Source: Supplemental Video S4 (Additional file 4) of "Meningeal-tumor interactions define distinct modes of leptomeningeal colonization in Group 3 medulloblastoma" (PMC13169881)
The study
The authors build a culture model of the leptomeninges, the membranes where the childhood brain tumour medulloblastoma spreads. Human medulloblastoma cells are added to a confluent monolayer of primary human meningeal cells (HMC, leptomeningeal fibroblasts) in DMEM/F12 without serum or growth factors, to approximate nutrient-poor cerebrospinal fluid.

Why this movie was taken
It is one of four long-term live-cell recordings of HMC-tumour co-cultures. Four tumour lines were used: D425, MED411, MED2112 (Group 3) and CHLA-01-MED (Group 4). The file carries no line name; from file order it may be CHLA-01-MED, but this is unsure. The view is a single greyscale transmitted-light panel, apparently from an Incucyte SX5 imaging system, with no fluorescent marker. The printed clock runs from 0d 0h 0m to 8d 0h 0m, in about 49 distinct frames (about 4 h apart if evenly spaced). The field is 1.51 x 1.10 mm; scale bar 400 µm.

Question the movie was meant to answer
How do the tumour cells and the meningeal cell layer behave and interact over days in co-culture?

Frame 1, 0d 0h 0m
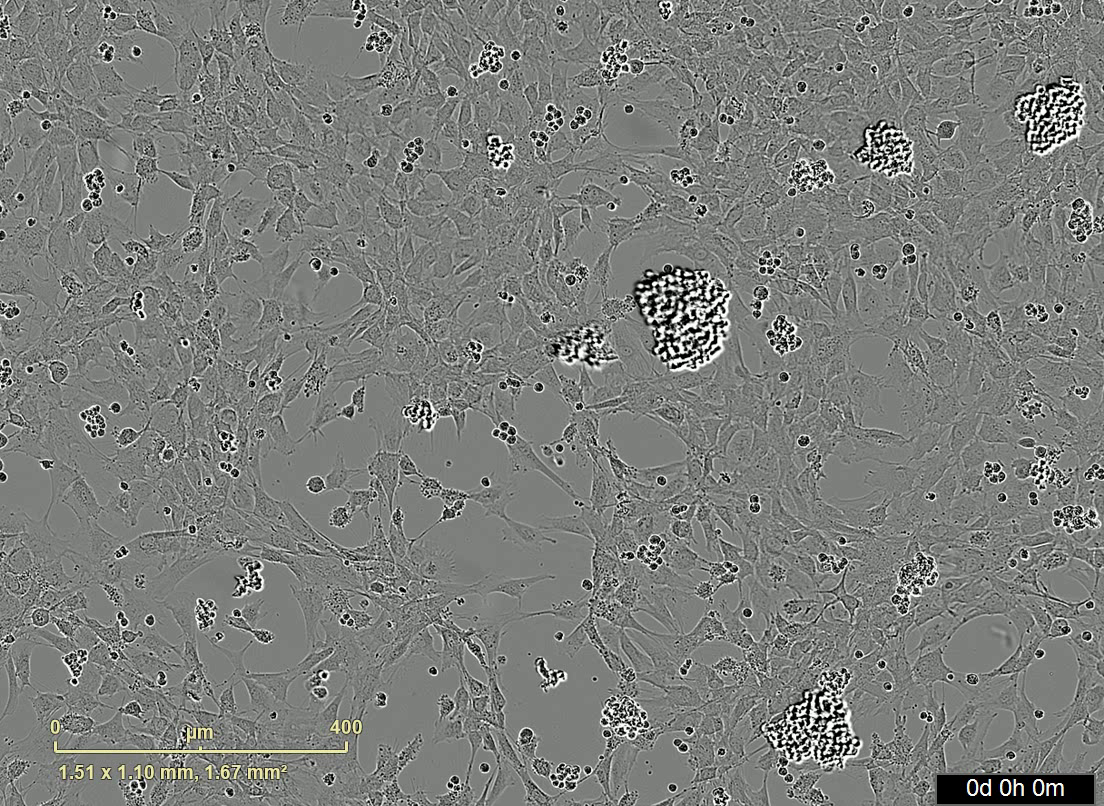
Two human cell populations share this dish. The meningeal fibroblasts (HMC) form the flat layer: they spread on the substrate, contact their neighbours, and stand in for the leptomeninges, whose fibroblasts normally make matrix and line the space filled with cerebrospinal fluid. The medulloblastoma cells have been placed on top. Without serum or growth factors, tumour survival and growth must rely on the cells' own programmes, the basal medium, and whatever the HMC supply through contact, matrix or secreted factors. The recording asks whether tumour cells attach, spread, grow or die on this layer, and whether the layer holds up.

At the start, the tumour cells are mostly round and compact, as single cells about 12-15 µm wide, grape-like groups, and a few dense aggregates, the largest about 140 µm across. They show little spreading, so they hold to one another more visibly than to the fibroblasts; one image cannot show whether they are firmly attached. The HMC are polygonal to spindle-shaped and mostly well spread, but the layer already has cell-free gaps bridged by thin processes, and some cells look granular and retracted, probably stressed by serum-free medium or handling. Without a marker, some isolated round cells could be dividing or dying HMC.

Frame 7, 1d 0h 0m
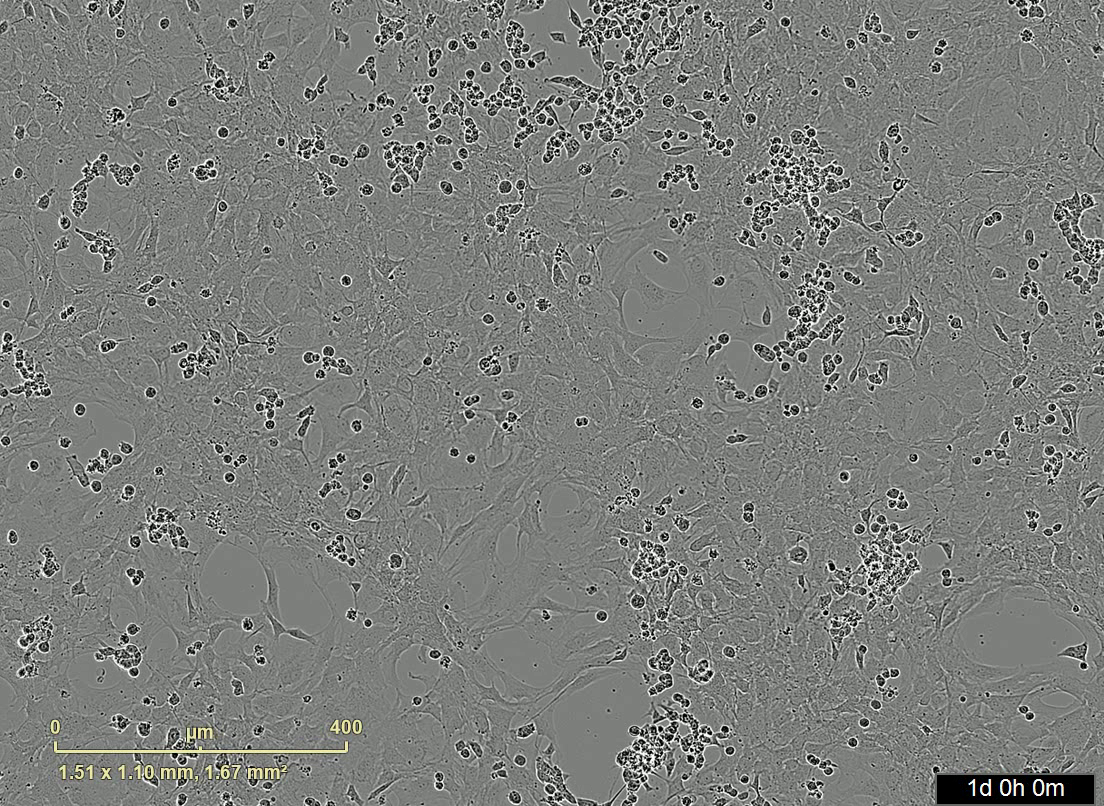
Over the first day the tumour cells exchange much of their cell-to-cell packing for contact with the meningeal layer. The dense aggregates are gone from their original places by 4 h, with looser clusters nearby. That is too fast for growth or death alone, so they probably settled, rolled or came apart, which suggests the largest were only weakly attached at the start. From 4 to 24 h the change is slower: clusters flatten into loose patches, single cells scatter around them, and some become spindle-shaped with short processes, a sign of adhesion and probably crawling. Most sit on HMC rather than in the bare gaps, perhaps favouring fibroblast surface or matrix, though HMC also cover most of the dish.

Tumour cells look more numerous, but dispersal, settling and division cannot be separated here.

The HMC recover rather than retreat: many flatten and spread thinly, and the central gap is partly refilled, while several lower gaps persist. Serum-free medium has therefore not stopped their spreading, and there is no widespread loss of the layer beneath the tumour patches.

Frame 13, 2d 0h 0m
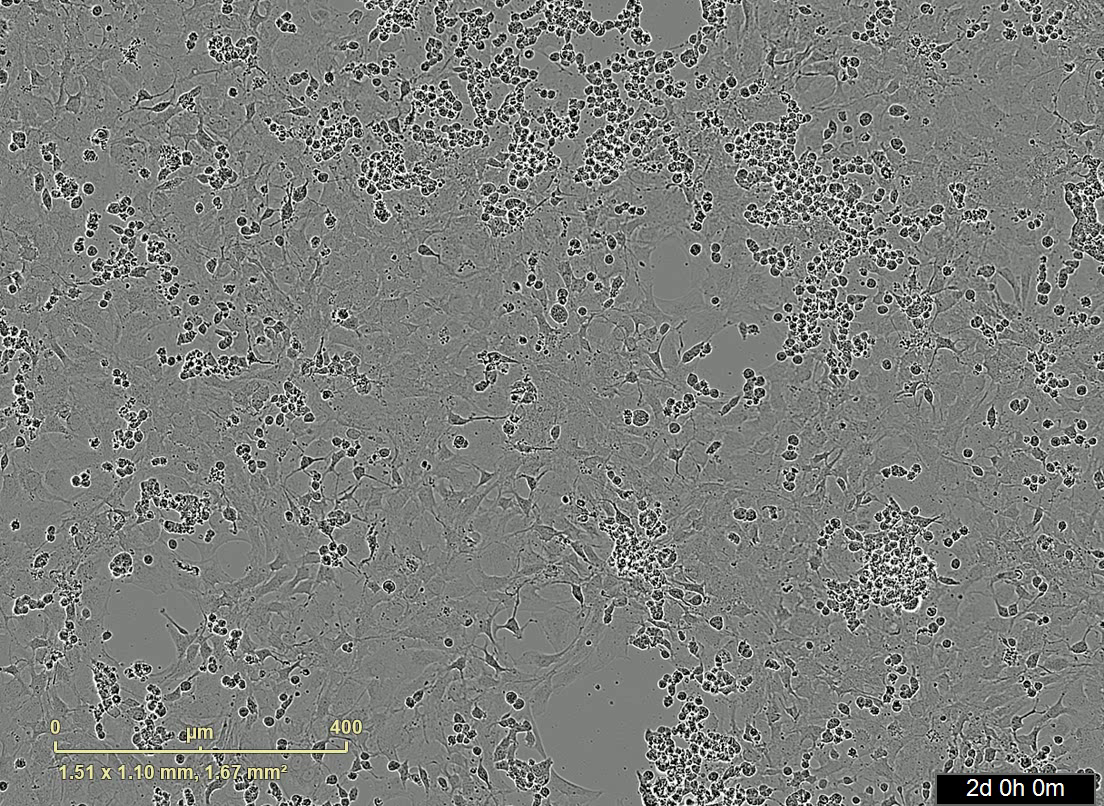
The tumour population is now probably growing on the meningeal layer. Its patches thicken and widen, mostly where they already were: those along the upper part merge into a near-continuous belt, and small groups become larger ones across the field. About four-fifths of the day's gain in covered area comes by 1d 12h, and the spread then slows. Gains in many separate places, with paired rounded cells common, fit local division better than settling alone, though no single division can be followed at 4 h spacing. Arrival from above still contributes: at 1d 4h an out-of-focus clump sits over the lower right-hand patch, and it appears to join that patch over the next hours. Cohesion is therefore returning as patches compact, while scattered cells keep spindle or branched shapes.

The HMC layer persists but keeps remodelling. Fibroblasts cover the lower right-hand gap by about 1d 16h, whereas the bare part of the central gap grows again by roughly half, so the refilling noted on day 1 only partly lasted. More dark, stellate cells appear; they could be retracting HMC or tumour cells extending processes.

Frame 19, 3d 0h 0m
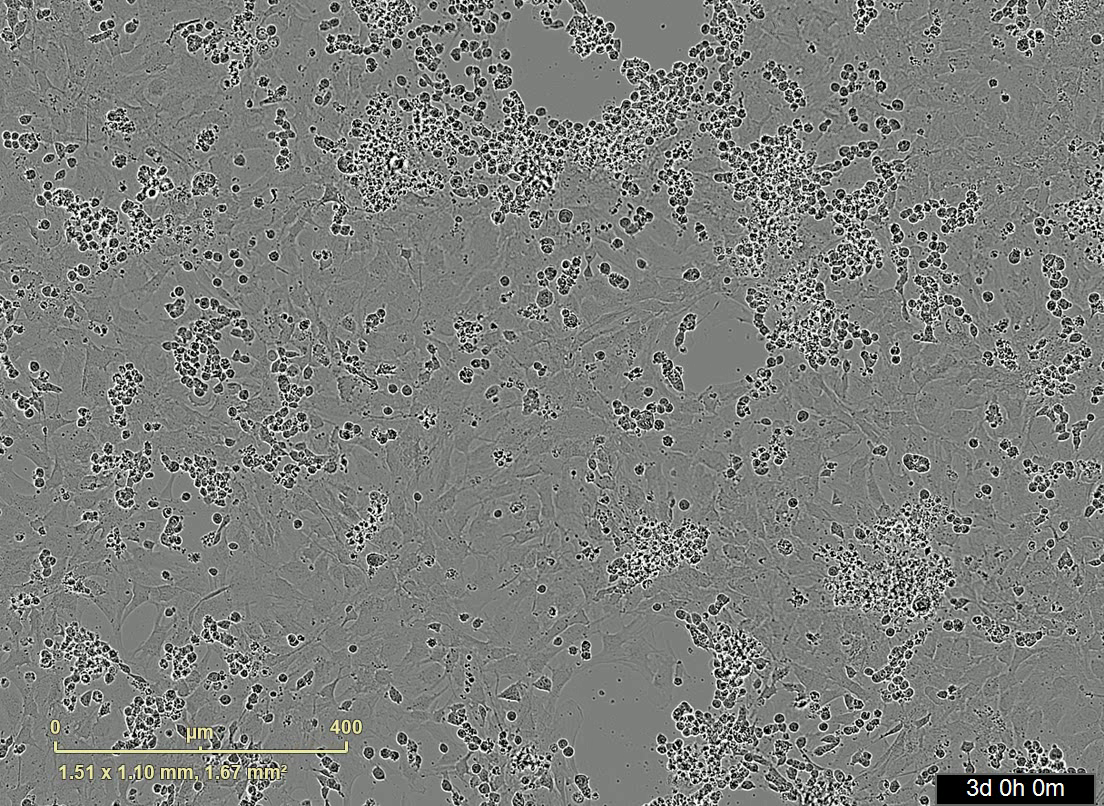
The tumour cells are gathering into thicker, more cohesive colonies, and the meningeal layer beneath is probably under tension. The upper patches condense into an arc while a new hole opens beside the older upper gap, starting around 2d 16h and wide by 2d 20h. Tumour cells end up crowded along its rim, as if carried with retracting HMC. That supports attachment to fibroblasts or their matrix more than to bare dish, though it is unclear whether colony pull, fibroblast contraction or loss of anchorage opened it.

Elsewhere the HMC hold: they spread over the upper part of the central gap, leaving a smooth-edged remnant beside which tumour cells align in a chain. Dark stellate cells become fewer, so many were probably in a reversible shape rather than dying.

Outward expansion has stalled, as the area the tumour covers hardly changes from 2d to 3d. Compaction explains part of this, and growth may now also be offset by death. Colony centres fill with bright, sub-cell-sized granules, while intact round cells remain at many margins. Fragmenting cells would explain this, but cells piling out of focus could contribute.

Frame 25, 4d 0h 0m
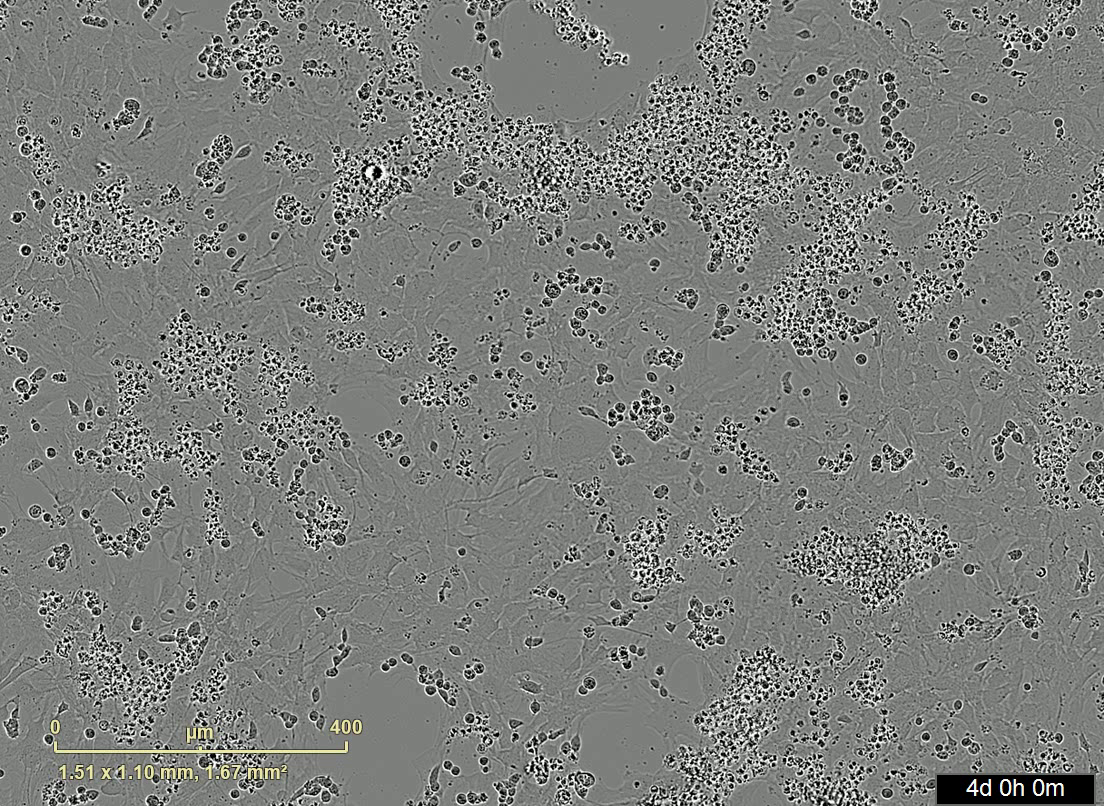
Tumour colonies are probably losing cells to death faster than they replace them, while the meningeal layer mostly stays alive and motile. The granular texture, confined to colony centres a day ago, spreads through nearly the whole upper belt. It also takes over left-hand colonies that still consisted of intact round cells, mainly from about 3d 12h onward. Because thin patches change too, piling out of focus is a weaker explanation; shrinkage and fragmentation fit better, though tightly packed small living cells cannot be excluded without a death marker. Many sparse cells and small clusters remain intact, so crowding may matter, perhaps through local nutrient depletion.

The HMC beneath and between colonies remain spread, arguing against general toxicity. They extend thin sheets across the central gap, nearly closing it by 3d 16h. Yet the upper hole widens sideways, leaving a tumour strand within it, and a new gap opens in the lower layer. Repair and retraction therefore continue together, probably reflecting local differences in adhesion and tension.

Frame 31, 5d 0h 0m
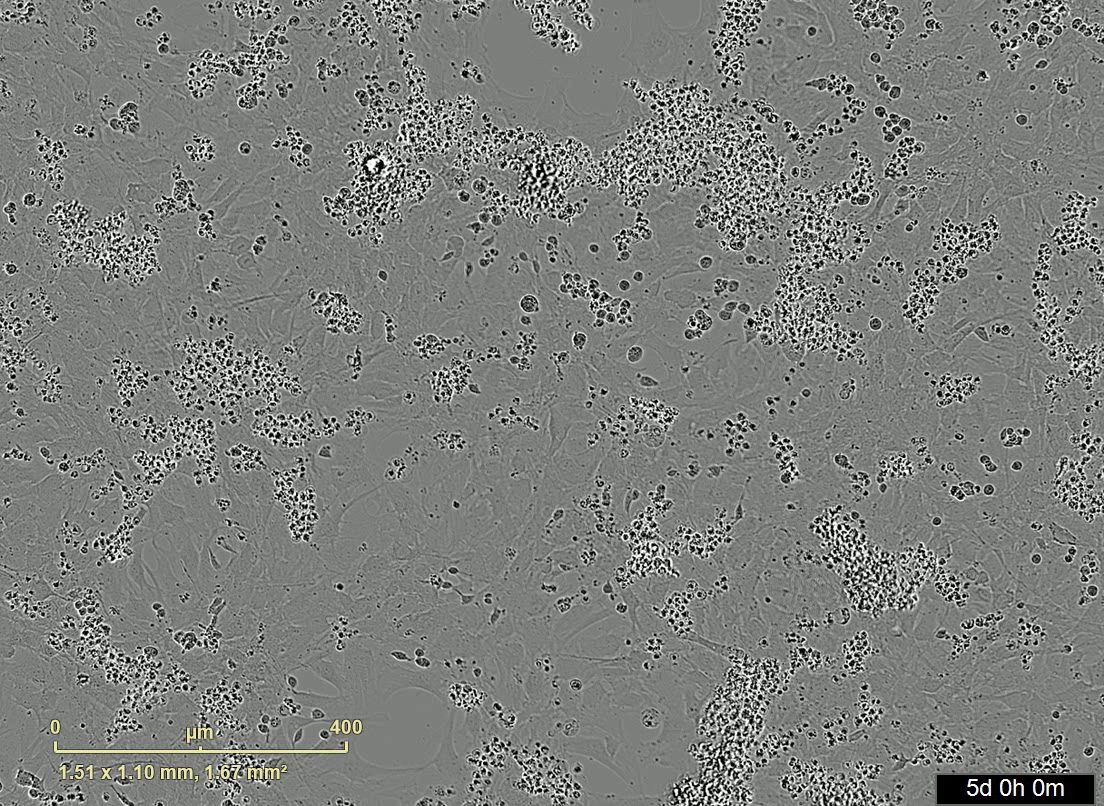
Loss of intact tumour cells now reaches the small groups, so crowding inside large colonies cannot be the whole explanation suggested earlier. One group of about a dozen round cells near the centre of the field starts to turn granular by 4d 4h and is almost entirely granular by 4d 12h, while a neighbouring group keeps intact cells throughout. That patchy, hours-long conversion fits cell death with fragmentation, perhaps set by each clone's state or local contacts. Some isolated cells are unusually large, with granular or vacuole-like contents; they could be swelling, failing to divide, or fibroblasts that have taken up debris.

The granular material still holds together: patches draw into denser islands and ridges, and the strand in the upper hole shortens into a clump between 4d 16h and 4d 20h. Movement of the underlying HMC probably helps gather it. The HMC send thin sheets into the upper hole and largely cover one lower gap, although the other stays open, so they remain alive and motile.

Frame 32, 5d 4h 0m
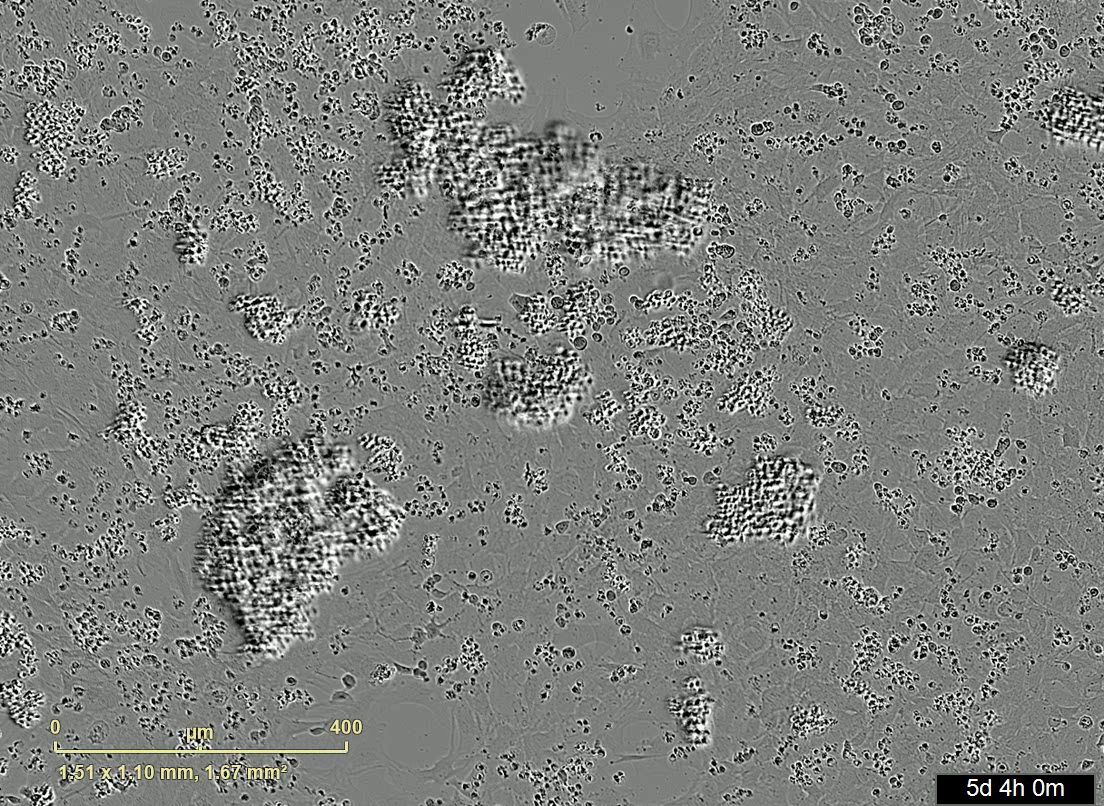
Most of the tumour material comes off the meningeal layer and resettles within a single 4 h interval, while the fibroblasts stay put. The upper belt, the left-hand colonies and the lower ridges are gone from their old places. Instead, thick, out-of-focus rafts up to about 450 µm across lie over the HMC, and small clumps and single cells are strewn almost evenly between them. Crawling, growth or death could not move so much this fast, so fluid flow probably did it, perhaps from a medium change or plate handling. In the companion recordings over the same hours, one culture is moderately disturbed and two are scarcely altered, so the tumour's hold on the HMC here was unusually weak or the flow unusually strong. The bare areas at the top and bottom of the field remain recognisable, so the view itself has not moved.

Tumour colonies were therefore held together more firmly than they were held to the HMC. Any firm attachment to fibroblasts on day 3 has been lost or was not enough to resist this flow; dying cells losing adhesion would fit. Some intact round cells persist, but new clumps here cannot be read as growth.

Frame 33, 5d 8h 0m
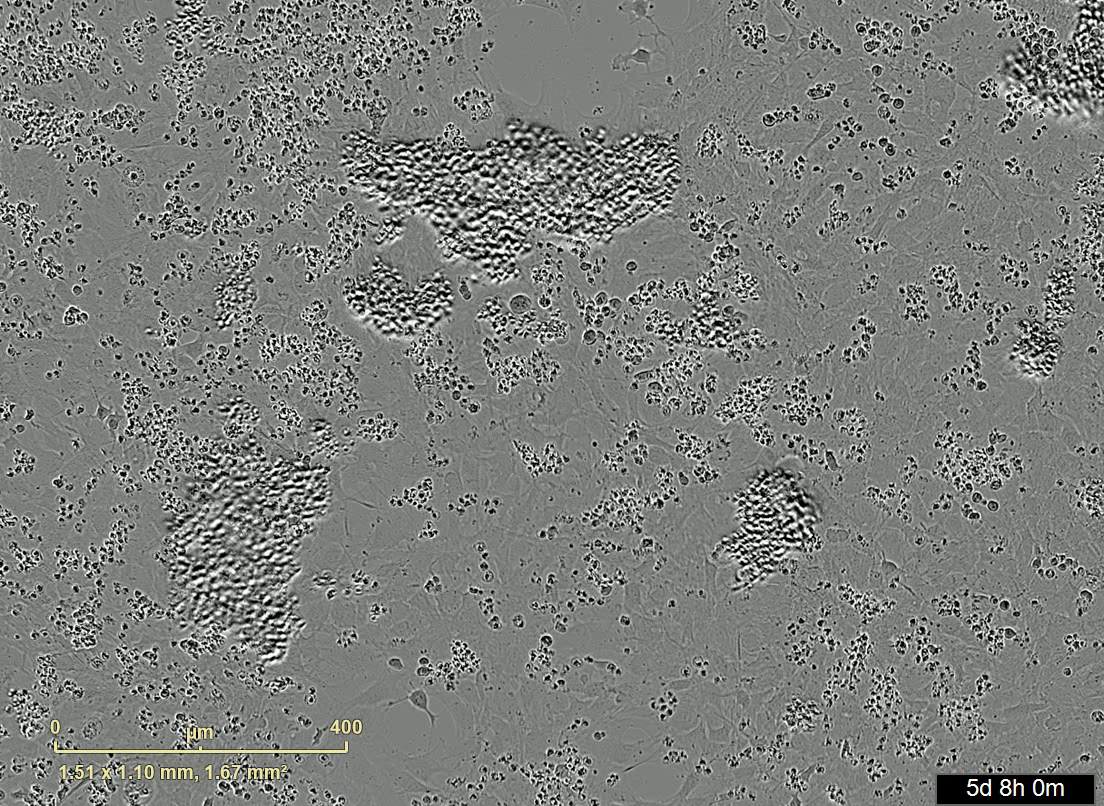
The detached tumour rafts are settling but have not regained a firm hold on the meningeal layer. The large upper and left-hand rafts come into better focus and keep their general outlines while shifting and deforming, so the material within them still holds together. A notched clump near the centre seems to reappear more than 200 µm away, beneath the upper raft, if its shape identifies it correctly. Two small clumps lower down have gone from their places, yet a loose cluster on the right stays put. Such uneven displacement fits residual fluid movement acting on weakly held material better than active migration, and some small clumps may already be caught on HMC or their matrix.

The HMC remain spread between the rafts and the upper gap stays open, so the disturbance has not stripped the layer. Intact round cells persist, including one about 28 µm wide with granular contents, but the rafts are still mostly granular. Better focus alone does not show recovery or growth.

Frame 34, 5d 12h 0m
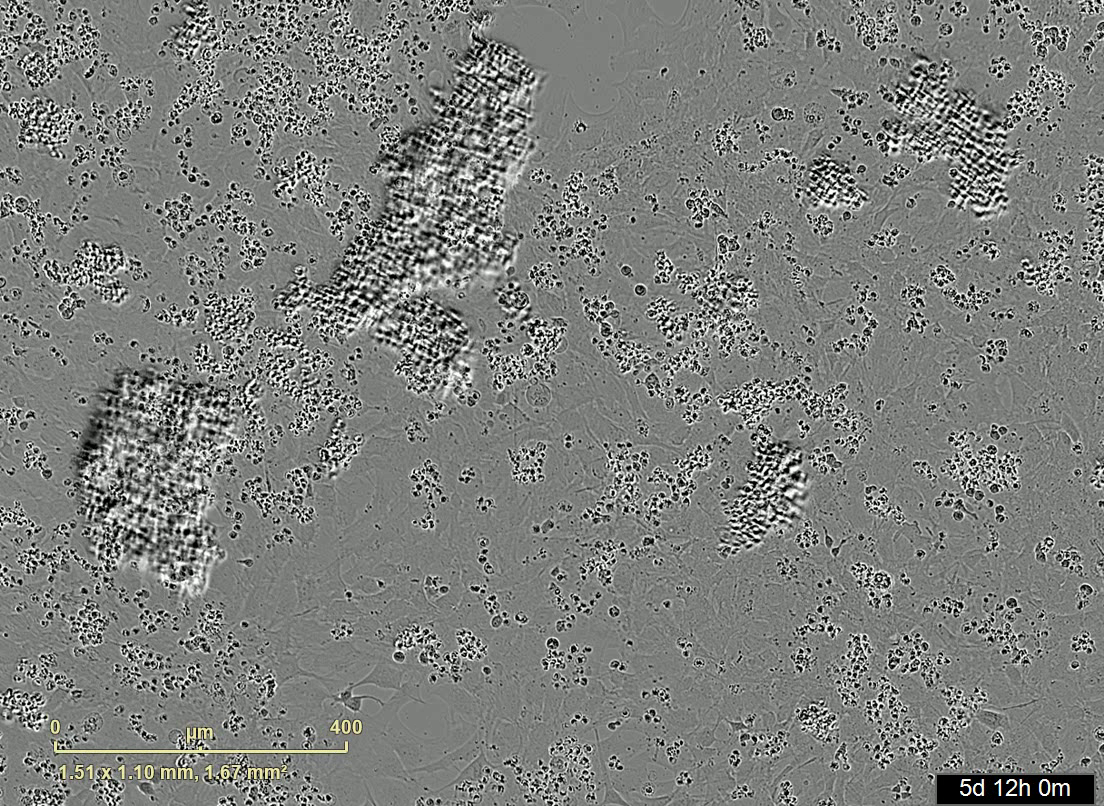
The large tumour rafts remain loose above the meningeal layer, moving as coherent pieces while many smaller groups stay held below. The upper raft has apparently swung from lying across the field to a steep slant at nearly the same length, about 450 µm, and the left-hand raft is displaced by more than 100 µm. Both are blurred again, so the settling I described at 5d 8h was not lasting. Cell-cell contacts, matrix or sticky debris could bind this material; passive drift explains its movement better than crawling.

By contrast, the loose right-hand cluster and several lower groups keep their places, suggesting that some tumour material is anchored to HMC or their matrix. Intact round cells remain among them, but net growth or death cannot be judged.

The HMC are still remodelling: thin sheets with smooth, curved edges border the upper gap, where two compact, branched cells have disappeared from view, perhaps by spreading or migrating. The fibroblast layer remains largely continuous elsewhere.

